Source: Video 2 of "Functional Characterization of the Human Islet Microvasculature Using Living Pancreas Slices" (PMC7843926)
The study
The authors use living pancreas slices from non-diabetic human organ donors to study how islet blood vessels and the mural cells on them (pericytes and smooth muscle-like cells) behave when vasoactive substances are applied, and compare this with mouse islets.

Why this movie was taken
To follow calcium in identified mural cells of one human islet while norepinephrine (20 µM, 3 min) is applied; the bath otherwise holds 3 mM glucose. The opening view shows endocrine cells by backscattered light (grey) and mural cells labelled with an NG2 antibody (magenta). The label marks islet pericytes and the "SMC" pericytes covering the feeding arteriole; asterisks mark the "SMC" pericyte region. The later view appears to be the calcium dye Fluo-4 in a fire-type colour scale (dark blue low, orange to yellow high); this reading comes from the paper's figures. Fluo-4 loads many cell types. Confocal images every 5 s; no clock or scale bar is visible in the two frames checked.

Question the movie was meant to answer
Does calcium in the mural cells of a human islet change when norepinephrine is applied, and if so, in which cells and when?

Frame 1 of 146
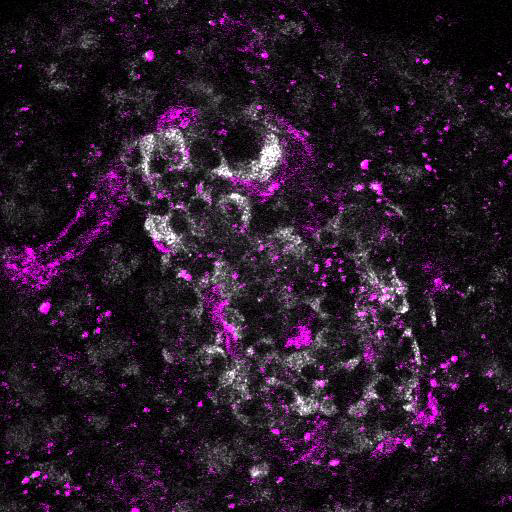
This is a human islet in a living slice, where clusters of endocrine cells sit among capillaries fed by an arteriole. Granule-rich endocrine cells scatter light strongly, and they form an irregular cluster with dark gaps that are probably nuclei, vessel lumens or less granular cells. NG2 antibody marks the mural cells. Outside the cluster, NG2-positive cells line both sides of a dark, tube-like space leading to the islet edge, as expected for "SMC" pericytes wrapping a feeding arteriole. Within and around the islet, shorter labelled stretches run between endocrine cells, probably pericytes on capillaries; the scattered puncta may be cut processes or nonspecific antibody.

Mural cells set vessel diameter: when their cytosolic calcium rises, myosin is activated and they can squeeze the lumen. In the human pancreas, sympathetic axons wrap the arterioles leading to islets and also run close to alpha and beta cells [PMC7985489]. Norepinephrine stands in for that input; it is reported to contract islet capillaries and reduce blood flow [PMC8109179]. α1 receptors would be expected to release stored calcium and promote calcium entry. Endocrine cells also have adrenergic receptors, so this map matters for assigning later Fluo-4 signals.

At 3 mM glucose, beta cells should be largely quiet. This frame establishes anatomy only; it shows neither resting calcium nor vascular tone.

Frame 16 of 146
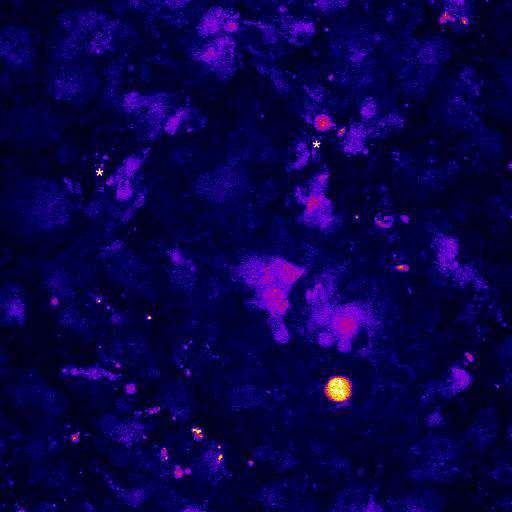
Calcium now becomes readable, but the tissue has not demonstrably changed: the view has switched from the anatomical map to what is probably Fluo-4, so this is a first look at the cells rather than a response. Near the feeding arteriole, the "SMC" pericyte region is mostly dim, with moderate signal in elongated profiles at the islet edge, probably mural cells, though NG2 is no longer displayed to confirm it.

The second asterisk lies by the NG2-positive band curving around the strongly scattering endocrine cells. This extends my first note: arteriolar-type coverage probably reaches that vessel segment too.

Clusters in the islet interior are brighter. They could be endocrine cells, and alpha cells are known to be active at low glucose, but they do not coincide with the strongest light scatterers of the opening map, so their identity is open. Because Fluo-4 is not ratiometric, brightness may instead reflect dye loading. One intensely bright, round cell may be damaged and calcium-overloaded. Nothing here marks norepinephrine's arrival, so each cell must be judged against its own later signal.

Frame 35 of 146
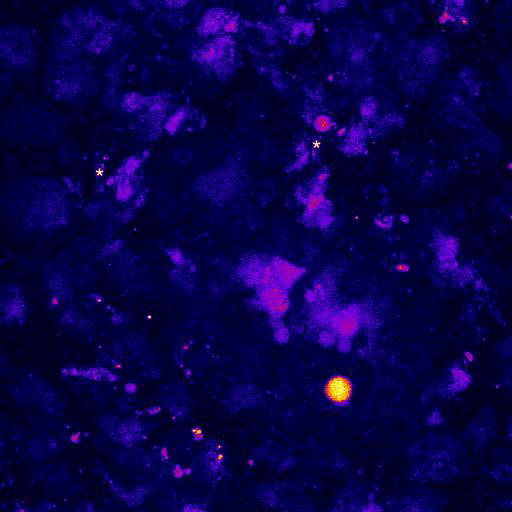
The islet holds a steady calcium baseline over this interval, about a minute and a half if each movie frame is one 5 s scan. Near both asterisks, the elongated profiles in the "SMC" pericyte region keep nearly the same dim-to-moderate Fluo-4 signal, with no sustained rise or spreading wave. The nearby vessel outlines do not visibly shift either. Either norepinephrine has not yet reached these cells or they have not responded; the frames cannot separate the two, though a pre-drug baseline is more likely.

The bright interior clusters are also stable, without clear oscillations. This weakens my suggestion of active alpha cells, which often show calcium spikes at low glucose, and makes uneven dye loading a better explanation, though brief or small events could be missed. The intensely bright round cell stays high throughout, as a damaged, calcium-overloaded or heavily loaded cell would. This steadiness gives a useful reference for any later mural response.

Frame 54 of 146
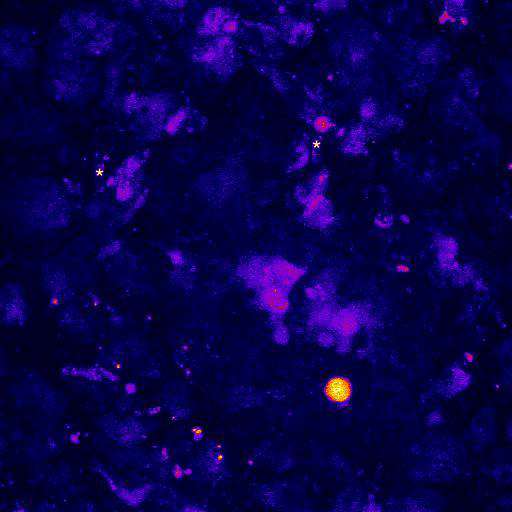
The "SMC" pericyte region still shows no clear calcium response. Fluo-4 signal near both asterisks stays dim to moderate, with no abrupt rise or wave from cell to cell, and the neighbouring vessel outlines do not narrow. α1-driven store release in contractile mural cells would normally appear as a fast, distinct jump, so norepinephrine has probably not acted yet, though no marker shows its arrival.

The main change is in an elongated, bent cell at the tissue margin far from the asterisks. Its Fluo-4 signal is flat at first, then rises in uneven steps over about a minute, dipping and recovering on the way to roughly one and a half times its starting level. Because the tissue around it barely moves, fluctuating calcium in a vascular or stromal cell is a better explanation than drift through focus. With no drug marked, the activity is probably spontaneous.

The interior clusters and the bright round cell show no transients. They only fade smoothly by several percent, as bleaching or dye loss would produce, giving no sign of islet-wide activation.

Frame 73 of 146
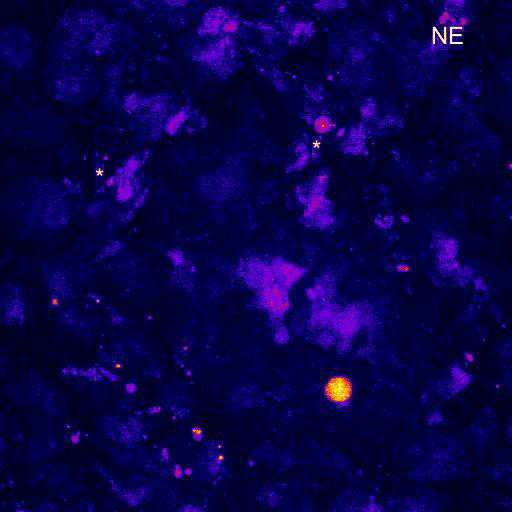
Norepinephrine is now being applied, as the NE label marks, but the "SMC" pericyte region has not yet shown a convincing calcium response. Fluo-4 near both asterisks stays at baseline, and the adjacent vessel outlines do not narrow. The label has been on for about 40 s at 5 s per frame and probably marks the solution switch, so the drug may still be washing in and diffusing into the slice.

Single cells are changing. The bent marginal cell, already active before the drug, surges by nearly half as the label appears, peaks one frame later, then falls to near its original resting level over about 30 to 40 s. A small cell between the first asterisk and the interior clusters fires within a frame of it: its peak signal rises by about half and is back within 20 s. The neighbouring tissue does not shift, so these look like real calcium transients. Their shared timing could be chance, a mechanical effect of switching solution, or a very early drug effect; the mural cells stay silent, which makes general drug arrival less likely.

The interior clusters keep fading smoothly without transients, so no islet-wide endocrine response is visible.

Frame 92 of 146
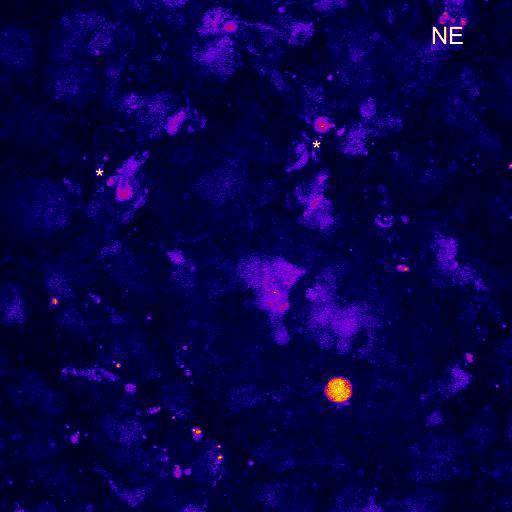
The "SMC" pericyte region may be starting a small, local calcium response to norepinephrine, but not the strong, coordinated jump α1 signalling could produce. Beside the first asterisk, the lower part of an elongated cell group becomes about a tenth brighter in Fluo-4 by the end of the interval, while the interior clusters and the overloaded round cell keep fading smoothly by a similar amount. The gain runs against that general fading but is modest and fluctuates along the way, so a real calcium rise is possible but unproven, and NG2 is not shown to confirm the cell type.

Near the second asterisk, a profile sharpens into a curved band without clearly brightening. That could be a mural cell changing shape, or a small shift in focus. The feeding vessel keeps its outer width, and the tissue around it stays almost still.

The drug label has now been on for about 135 s at 5 s per frame, so slow wash-in alone is a weaker explanation. Quiet interior clusters fit low glucose: norepinephrine usually inhibits beta cells through α2 receptors [PMC8329585], with little activity here to suppress.

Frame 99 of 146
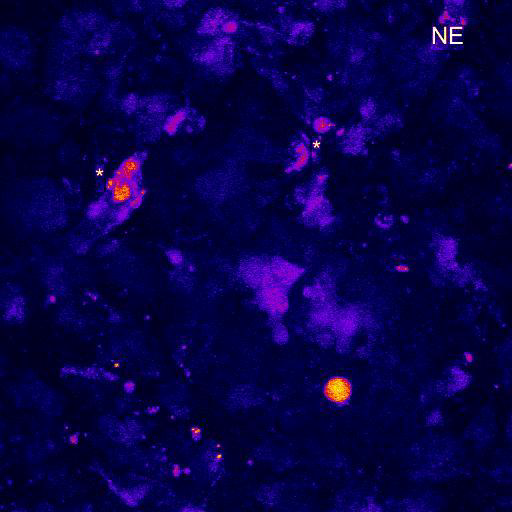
The "SMC" pericyte region now mounts a clear calcium response, about two and a half minutes after the norepinephrine label appeared at 5 s per frame. Beside the first asterisk, a small profile at the edge of the elongated cell group and a neighbouring cell brighten first. Within about 15 s the whole group jumps to more than twice its Fluo-4 baseline, and weaker strands light up along the feeding vessel away from the islet. The curved profile near the second asterisk follows within about 10 s and rises by more than half. An elongated cell within an NG2-positive patch between the two asterisks begins a slower, smaller rise.

Near-synchronous onset in separate vessel segments favours a shared drug signal, probably α1-driven store release, with calcium entry sustaining it; gap junctions could help recruit neighbours. The delay suggests slow drug delivery into the slice.

The feeding vessel also starts to tighten. Its outer wall on one side moves inward, cutting outer width by roughly 7%, and an unresponsive cell just outside that wall is drawn in with it. Tissue that had been nearly still now shifts, most strongly around this vessel. This fits contraction, although movement of the slice contributes and the lumen itself is not resolved. The interior clusters show no rise.

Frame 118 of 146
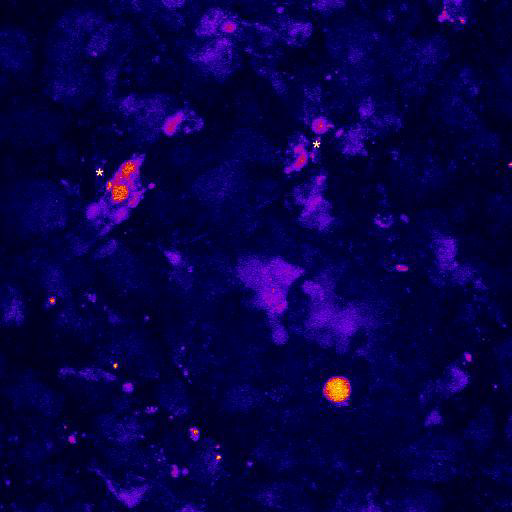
The "SMC" pericyte region holds its calcium high for about a minute and a half, so norepinephrine has evoked a plateau rather than a brief spike. Beside the first asterisk, Fluo-4 stays bright at both ends of the cell group with no clear oscillation. The other sites are slower: the curved profile near the second asterisk climbs until about 10 frames after onset, to nearly double its baseline, and the elongated cell in the NG2-positive patch between the asterisks reaches nearly one and a half times its own. Store release alone would usually fade as stores empty, so continued calcium entry probably sustains the plateau. In brain ensheathing pericytes, calcium signals draw on both voltage-gated channels and IP3-receptor release [PMC10164186].

The feeding vessel reaches its narrowest early in this interval, about 50 s after calcium began to rise, with outer width down by about a tenth, and mostly stays there. Surrounding tissue is pulled along and toward it, and a thin beaded process emerges beside the cell group. Contraction explains these changes best, though some slice movement is mixed in and no lumen can be measured.

The NE label has just disappeared, yet calcium has not clearly fallen in the cell bodies, as expected if drug lingers in the tissue. The label outlasted the stated 3 min at 5 s per frame, so times are approximate. The interior clusters keep fading without any rise, keeping the response to the vascular region.

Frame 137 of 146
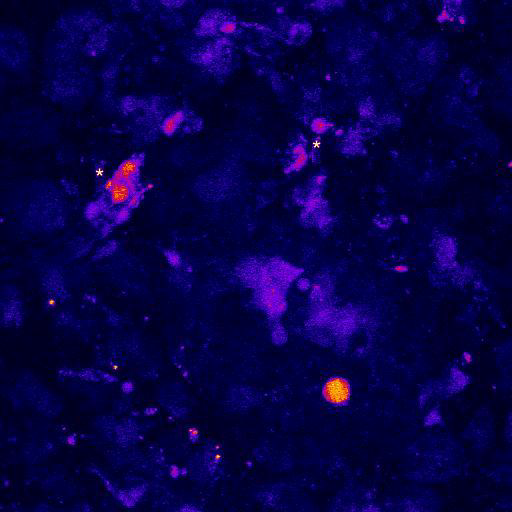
The "SMC" pericyte region still has not returned to baseline about 105 s after the NE label disappeared, but recovery has begun unevenly. The upper end of the cell group beside the first asterisk holds its Fluo-4 signal, while the lower end and the profile near the second asterisk have lost about a fifth to a quarter of their rise. The wall strands have lost over a third, and the weakly responding vessel segment farther from the islet nearly half. Smooth fading of the interior clusters shows that bleaching or dye loss explains part of this, but not the larger falls. Norepinephrine may leave the slice slowly; continued calcium entry or slow pumping back into stores and out of the cell could also prolong the plateau.

The feeding vessel relaxes slightly at most levels, its outer width now roughly 6 to 9% below the pre-response value. Partial decline of calcium and width together argues against lasting calcium overload or a fixed focal shift, though tissue movement continues. A small rounded profile separates from an interior cluster whose brightness shows no rise.

A small cell in an NG2-positive patch at the opposite islet margin brightens slowly. It could be a late mural response or a cell drifting into focus.

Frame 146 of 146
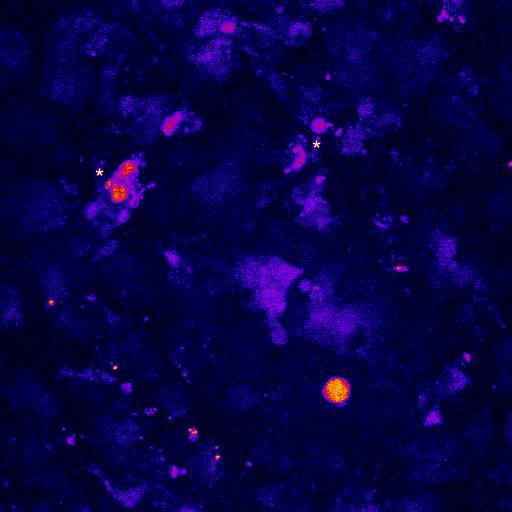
The "SMC" pericyte region ends the recording with its calcium still raised, about 150 s after the NE label disappeared. Beside the first asterisk, both ends of the cell group keep three quarters or more of their Fluo-4 rise, and the curved profile near the second asterisk keeps about 70%. The wall strands have now lost about half of theirs and the vessel segment farther from the islet more than half, only partly through general fading. Calcium may be falling first in thin processes, where pumps clear a small volume quickly. The tip of one thin process also dims late, perhaps for the same reason or by leaving focus. The feeding vessel remains a few percent to about 9% narrower than before the response, depending on the level measured.

The NG2-positive cell at the opposite islet margin brightens further, too late and too gradually to assign to the drug.

For the movie's question, the arteriolar mural cells most likely respond to norepinephrine with a delayed, sustained calcium rise and a modest contraction, while the interior clusters show no rise. Without full recovery, a second application or an α1 blocker, I cannot show that the receptor drives it. The outer wall narrowing supports constriction, but the lumen was not measured.

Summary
The mural cells of this human islet wrap its supplying vessels and can tighten them when calcium rises. The opening map, a still held for 15 frames, shows NG2 along a feeding vessel and a band curving around endocrine cells. Times run from the first Fluo-4 image (frame 16) at 5 s per frame. Fluo-4 stayed at baseline beside both asterisks through frame 73 (4.8 min), after the norepinephrine label came on at frame 65 (4.1 min). From frame 94 (6.5 min), nearly two and a half minutes into the label, the cells beside the first asterisk rose about 2.5-fold within some 20 s; the curved profile near the second followed and nearly doubled. The feeding vessel's outer width fell by about a tenth by frame 104. The α1 pathway could release stored calcium, with entry sustaining it, but neither step was tested. The label went off after frame 115 (8.3 min). Cell bodies kept most of their rise to the end (10.8 min), while wall strands lost about half. Interior clusters showed no rise, only smooth fading throughout.

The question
Largely yes for arteriolar cells. Calcium most likely rises in "SMC" pericytes during norepinephrine: compare frame 92 with frames 99 and 118. The responding profiles lie on the NG2-positive vessel end and curved band of frame 1, assuming the two views register, which supports their identity. NG2-positive stretches inside the islet show no rise, but their Fluo-4 signal is very dim, so a capillary pericyte response cannot be excluded. One NG2-positive cell at the opposite margin brightens slowly until the end. The label lasts 51 frames, longer than the stated 3 min at 5 s per frame, so delays are approximate. Without full washout recovery, a vehicle control or an α1 blocker, causation rests on timing and near-synchronous onset.

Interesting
1. The feeding vessel tightens as calcium rises: one outer wall moves inward between frames 94 and 104, an unresponsive cell beyond it is drawn in, and the width partly recovers later. Weaker calcium signals appear almost together along the vessel away from the islet. Confidence is moderate for contraction, because the whole slice also shifts, and low for lumen narrowing. A lumen dye with volumetric imaging would test it.

2. An elongated cell within an NG2-positive patch between the two asterisks rises by nearly half, reaching its midpoint about 20 s after the first cells reach theirs. It is probably another responding mural cell, recruited later or reached later by the drug. Confidence is high for the brightening and moderate for identity. NG2 and smooth muscle actin staining afterwards would resolve it.

3. The brightest Fluo-4 clusters do not match the strongest light-scattering cells, which weakens the endocrine reading and makes their silence poor evidence about beta cells. Confidence is moderate. High glucose, then depolarisation with potassium, followed by hormone staining, would show which cells are loaded and excitable.

